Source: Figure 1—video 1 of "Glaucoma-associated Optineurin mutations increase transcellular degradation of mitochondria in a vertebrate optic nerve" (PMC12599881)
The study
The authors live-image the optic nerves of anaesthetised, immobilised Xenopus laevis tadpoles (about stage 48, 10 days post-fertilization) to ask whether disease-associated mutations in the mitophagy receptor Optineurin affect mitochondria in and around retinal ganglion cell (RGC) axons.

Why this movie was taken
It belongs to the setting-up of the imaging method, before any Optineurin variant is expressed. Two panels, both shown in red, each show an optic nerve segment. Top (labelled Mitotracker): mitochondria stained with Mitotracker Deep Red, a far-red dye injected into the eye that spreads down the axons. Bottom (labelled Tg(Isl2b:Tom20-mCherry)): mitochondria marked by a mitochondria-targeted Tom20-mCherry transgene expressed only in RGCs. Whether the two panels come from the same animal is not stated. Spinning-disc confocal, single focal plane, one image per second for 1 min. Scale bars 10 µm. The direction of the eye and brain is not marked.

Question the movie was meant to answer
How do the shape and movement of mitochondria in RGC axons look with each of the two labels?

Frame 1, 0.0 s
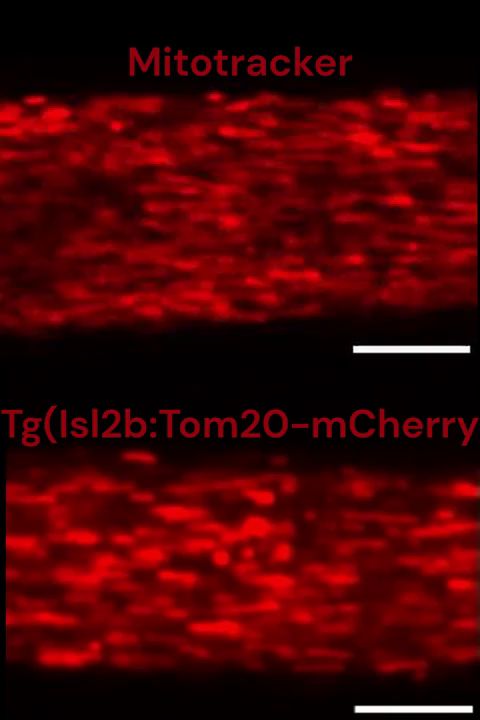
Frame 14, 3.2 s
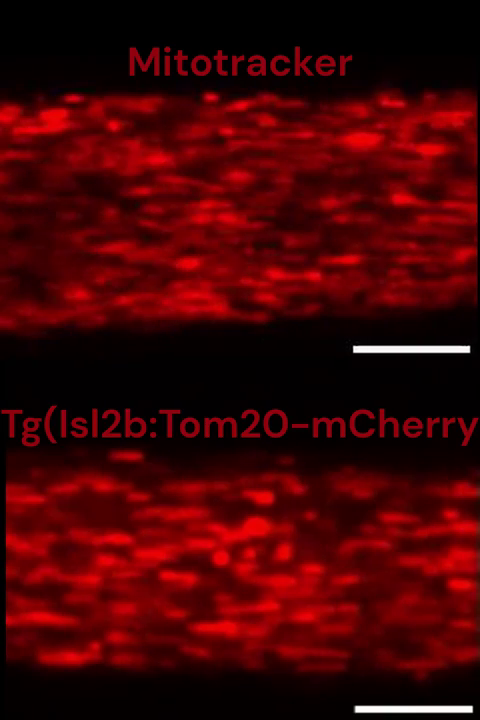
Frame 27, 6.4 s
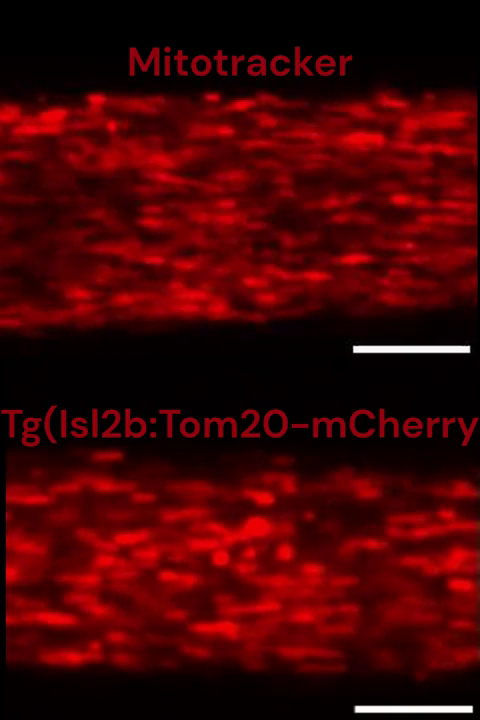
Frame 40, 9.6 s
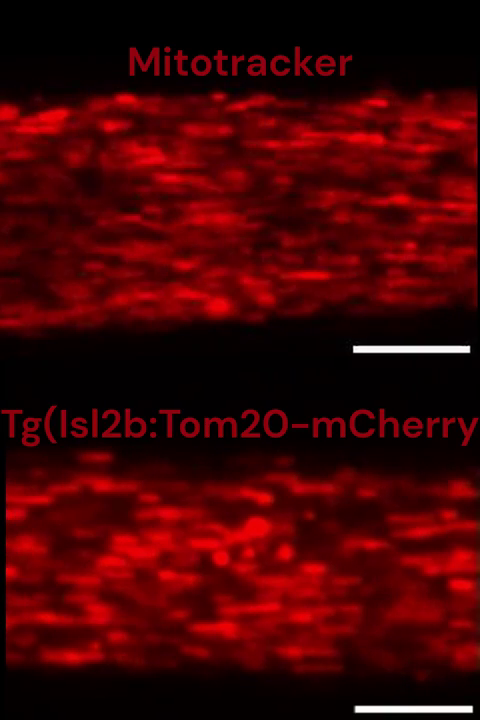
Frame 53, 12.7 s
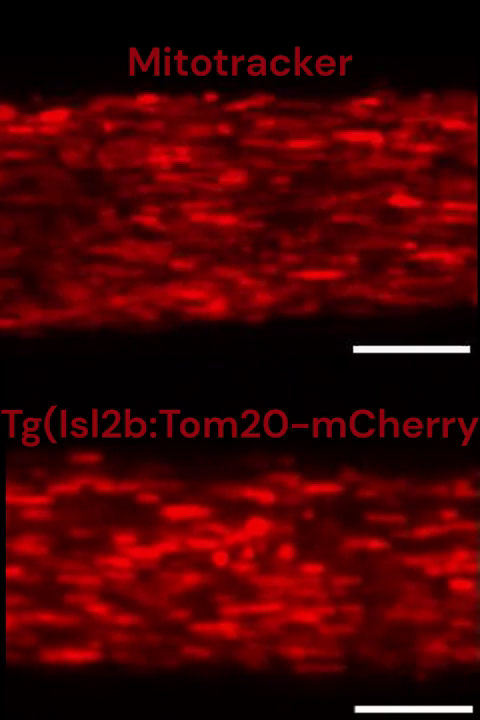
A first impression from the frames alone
A local cluster of round Tom20-mCherry bodies stays at one site for the minute while rod-shaped mitochondria move around it. Seen: several bodies about 1-2.5 µm wide sit together, do not travel and contrast with the aligned rods elsewhere. Several remain at 60 s. Established: rounded mitochondria can be depolarised or degrading, and optic nerve axons in other work shed mitochondria to glia. Inference: this could be a stalled or degrading group in one axonal swelling, or RGC-derived material already outside the axons. Clustering at one site, with no similar cluster elsewhere in this segment, suggests a local cause. No marker here decides between these.

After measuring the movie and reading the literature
Round, parked mitochondria sit together in tadpole nerve
In one living tadpole optic nerve, four mitochondria-marked bodies, most of them rounder than usual for about 45 seconds, stay parked near one spot while other mitochondria move, but whether they are damaged, being shed or simply resting could not be tested.

What could not be tested comes first. This movie has no axon membrane, glial, lysosome or membrane-potential marker and only one focal plane, so it cannot show whether these bodies are damaged, stalled together in one axon, or outside axons. Two tests also went against the more interesting reading: special clustering and real loss.

Near the middle of the one Tom20-mCherry nerve, four bright bodies lie within 5.7 x 3.3 µm. All four stay parked: they end 0.3-0.7 µm from where they began after 60 s, well under the paper's cutoff for stationary, while slanted kymograph tracks show other mitochondria moving in the same rows. By a fixed shape measure 3, 4 and 4 of the four are round in successive 15 s windows, then 2 of 4. Among 53 other stationary sites in the same nerve 10-12 are round. So the bodies are rounder than most, but not a class apart. There is no clipping, and panel drift is about 0.2 µm.

Staying still is ordinary here: 42 persistent areas were listed, many of them rods. Round spots are grouped more tightly than shuffled labels only in the first 15 s (p=0.003-0.03, uncorrected; later p=0.06-0.45). Two of the four bodies fade late, A to 0.55-0.57 and D to 0.67 of their mid-movie contrast, but 7 and 10 of the 53 other sites fade as much, fading is stronger toward the upper side (rho 0.30, p=0.029), and the nerve profile narrows from 185 to 174 px. A shift of the focal plane would do this.

Two explanations remain about equally likely. The bodies may be stopped, rounded mitochondria in axon swellings or protrusions, or just outside axons. The source paper, using the same reporter with a membrane marker, reports rounder mitochondria in protrusions, most of which persist for about 8 min, and static mitochondrial signal outside axons; its electron microscopy shows grouped bodies in astrocytes and in an axon. Or they may be short or tilted mitochondria of neighbouring axons that happen to lie close in a crowded plane.

None of the four other movies opened is a matching control; one shows static clumps. The source paper is the nearest known work, and groups of round, immobile mitochondria are also reported in damaged peripheral nerve. What is left is one unremarked site in one nerve that fits a known kind of event. Z-stacks with axon and astrocyte membrane markers would settle where the bodies are.

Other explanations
1. Ordinary stopped mitochondria, short, tilted or overlapping, from neighbouring axons (about 45%). For: about 40-50% of mitochondria are stationary in this nerve; 10-12 of 53 other stationary sites are also round; A begins as a tailed body joined to a strand; clustering fragile. Against: D is rounder than all 53 other sites in two of four windows and B is at the 81st-98th percentile throughout.
2. Change of focal plane or tilt. As the cause of the roundness and stillness: about 10%; roundness is there from the first frame, and panel sharpness does not fall (0.0183 to 0.0198). As the cause of the late fading: likely (about 75%); fading depends on height in the nerve, upper neighbours fade to 0.44-0.78, and the nerve narrows. Against: lateral neighbours B and C do not fade.
3. Glial debris: the out-of-axon part of the leading explanation; no astrocyte marker, untested.
4. Saturation, duplicated frames, whole-image drift: rejected for the stillness.

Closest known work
PMC12599881 (source, opened): nearest. Same nerve and Tom20-mCherry reporter; rounder mitochondria in axon protrusions, static Tom20 signal outside axons. Differs: sparse axons with a membrane marker, so location is known. What is left as new: only that several such bodies may sit together in one dense nerve for about 45 s.
PMC6160719 (opened): in vivo saphenous nerve; focal accumulations of short, round, depolarised, immobile mitochondria after inflammation or light damage. Differs: disease or damage model, peripheral nerve, potential dye; healthy controls also had round, polarised mitochondria.
Davis et al. 2014 (mouse optic nerve head; tried as PMC4084443, an id from memory, not available): known here only through the source paper.
PMC5595681 (abstract only): fragmented mitochondria accumulate in aged fly wing-nerve axons.

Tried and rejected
Single-peak width tracking jumps between neighbours for A, C and a small top-right spot; only clean widths are used and that spot is dropped. A robust claim of special clustering: rejected. Real loss of A and D: not supported; other sites fade as much and fading follows height in the nerve. Simple left-right tilt: no correlation with x (rho -0.02, p=0.91). Stalled traffic: not supported, since tracks cross the same rows, but in one plane they may be in other axons. The Mitotracker panel is a weak control: different label, animal unknown, and its late sideways offset estimate of 12-14 px was not resolved.

